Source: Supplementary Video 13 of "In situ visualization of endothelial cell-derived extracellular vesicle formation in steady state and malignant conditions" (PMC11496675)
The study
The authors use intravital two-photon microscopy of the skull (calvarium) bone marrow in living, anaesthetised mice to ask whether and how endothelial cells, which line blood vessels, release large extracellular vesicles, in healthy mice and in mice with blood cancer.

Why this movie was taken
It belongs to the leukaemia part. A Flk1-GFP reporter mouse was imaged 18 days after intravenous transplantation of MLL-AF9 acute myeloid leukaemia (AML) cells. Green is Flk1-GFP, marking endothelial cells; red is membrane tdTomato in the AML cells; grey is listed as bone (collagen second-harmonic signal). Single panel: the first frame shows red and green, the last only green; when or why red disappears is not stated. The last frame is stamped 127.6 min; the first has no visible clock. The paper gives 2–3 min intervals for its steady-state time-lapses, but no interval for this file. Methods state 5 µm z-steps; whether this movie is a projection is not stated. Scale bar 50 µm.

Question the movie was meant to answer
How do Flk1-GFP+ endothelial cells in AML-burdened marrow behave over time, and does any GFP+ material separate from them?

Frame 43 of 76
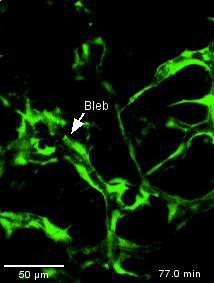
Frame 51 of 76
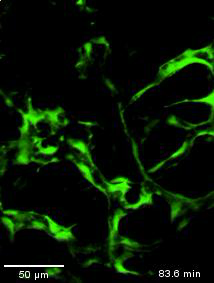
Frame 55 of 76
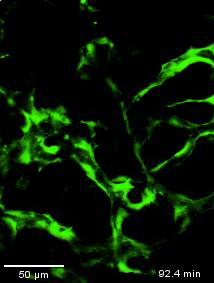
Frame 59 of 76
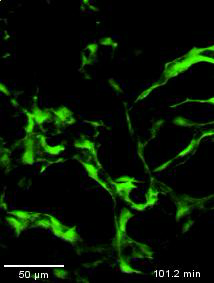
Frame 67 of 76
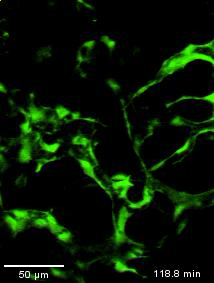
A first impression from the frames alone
A released GFP+ body lingers, approaches a second endothelial cell and is lost beside it, as if endothelium were handing material to endothelium. Frames: a bleb at 77 min becomes a separate body of about 3-4 µm by 79-84 min. It stays within about 10 µm of its parent until 99 min and is last seen just off the tip of the crescent cell. At 101 min the body is not distinct, while the crescent's near tip looks slightly more extended toward its last position. Inference: local capture or fusion by a neighbouring endothelial cell is possible, so the vesicle would act over one cell distance rather than enter the blood. A faint signal across the gap at 92-97 min leaves a tether possible, and loss of focus could explain the disappearance.

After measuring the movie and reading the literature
Shed vessel-cell fragment lingers, then vanishes; handover unproven
In one event in leukaemic mouse bone marrow, a 3.5-4 µm piece shed by a blood-vessel cell stays near that cell for about 20 minutes and then disappears from the displayed image within one frame, but nothing measurable shows that a neighbouring vessel cell took it up.

Leukaemia damages marrow vessels, and this paper shows marrow endothelial cells shedding large GFP+ vesicles. The first reader proposed that one of them was handed to a neighbouring endothelial cell. This concerns a single event, and the test that would settle its fate, following the vesicle through the raw z-stack, could not be run.

The vesicle is real. A compact body, 3.5-4.1 µm across, sits off the end of the marked cell from 79 to 99 min, found in 10 of 10 unique frames. At 101 min it is gone: local contrast falls from 69 to 7 in one 2.2-min step. The authors annotate the same bleb and release in Fig. 5e.

The journey to the neighbour does not hold up. The field slid about 5 µm, matching the body's sideways travel. Distance to the crescent-shaped cell fell early, hovered around 9-11 µm and ended at 7.9 µm, with the parent nearer at 5.3 µm. Signal between body and parent rose at 94.6-99 min, so contact with the parent is at least as plausible, and full separation is not certain.

Nor does the neighbour measurably gain material. Its bright area and mean stay in the range of other frames. The tip box rose by 1,342 units, under half the vesicle's 3,170, but a one-pixel alignment error moves it by about 2,000; the rise is gone two frames later, and the whole-crescent window did not rise. Saturation could hide a small gain.

Loss from the displayed slice is my preferred reading, at about 60%. Fig. 5e calls the sequence a 'z stack slice', planes were 5 µm apart, bone signal spreads over the tissue in later panels, and the body moved 3.3 µm in its last interval. Two measurements speak against it: no field-wide focus jump, and abrupt loss is rare among compact spots, 2 of 1,426, although most of those are probably taller structures. Uptake by an unlabelled phagocyte, lysis, or return to the parent remain untested.

The paper reports the release but not this vesicle's fate. In another movie it describes a vesicle touching endothelium and becoming undetectable; this was 1 of 4 movies I opened. Endothelial uptake of endothelial vesicles is known from culture and from injected vesicles. What is seen is a lingering vesicle lost from view beside two endothelial cells; the handover is not supported.

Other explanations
1. Re-contact with, or resorption by, the PARENT, about 15%. For: nearer cell at last sight (5.3 v 7.9 µm); bridge rises to 39-81 at frames 56-58. Against: the parent-end box falls at loss (15,207 to 11,616), though that box was not registered and includes the body's edge. A tether throughout would mean it never fully separated.
2. Capture or fusion by the CRESCENT cell, about 8%. For: transient +1,342 at the tip, about 42% of the body. Against: within registration error, gone two frames later, no rise in the whole window; no contact frame, no steady approach. About 10-24% of crescent pixels are saturated, so a small gain could be hidden.
3. Uptake by a non-GFP phagocyte, or lysis, about 15%. For: sudden loss; the paper shows GFP+ EVs inside immune cells by imaging flow cytometry. Against: nothing specific; untestable here, as there is no phagocyte channel.
4. Display artefact (repeat, splice, dimming), about 2%. Against: frames are unique and mean green falls only 22.57 to 21.61 at 58-59.

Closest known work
Nearest: PMC11496675 (source, opened): the same event up to release, and EV-endothelial contact then loss in Video 7. Left as new: only that this particular vesicle lingers about 20 min and is lost beside endothelium in AML marrow.
PMC11472237 (opened, passages): endothelial EVs are taken up by endothelial cells in HUVEC culture, and labelled EVs injected into mice are found in aortic endothelium. Same donor and recipient type; but purified, labelled EVs, not a native body followed from its parent.
PMC6296015 (opened, passages): endothelial EVs of about 120 nm internalised by endothelial cells in culture, with a paracrine role raised; far smaller, in vitro.
PMC5712531 (search abstract only): endothelial cells are among non-professional phagocytes of apoptotic cells.
PMC6031709 (search abstract only): live imaging of endothelial apoptosis in zebrafish brain vessel pruning; fragment fate not checked.

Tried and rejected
The first spot-loss census flagged only arrow lettering and missed the body's own loss, so its null was discarded; the revised one finds the body in 10/10 frames and flags its loss. A focus jump at frames 58-59 was sought and not found, against my reading. Crescent gain was tested against a simulated merge and 1-px misregistration: no support for a full merge, inconclusive for a partial one. Automated body-to-parent distances failed for frames 53-58 in a check and were redone in a check. Not run: following the body in z (no stack supplied); phagocyte or plasma label (no channel); a registered parent-gain test; identity of the frame-73 EV with the first.

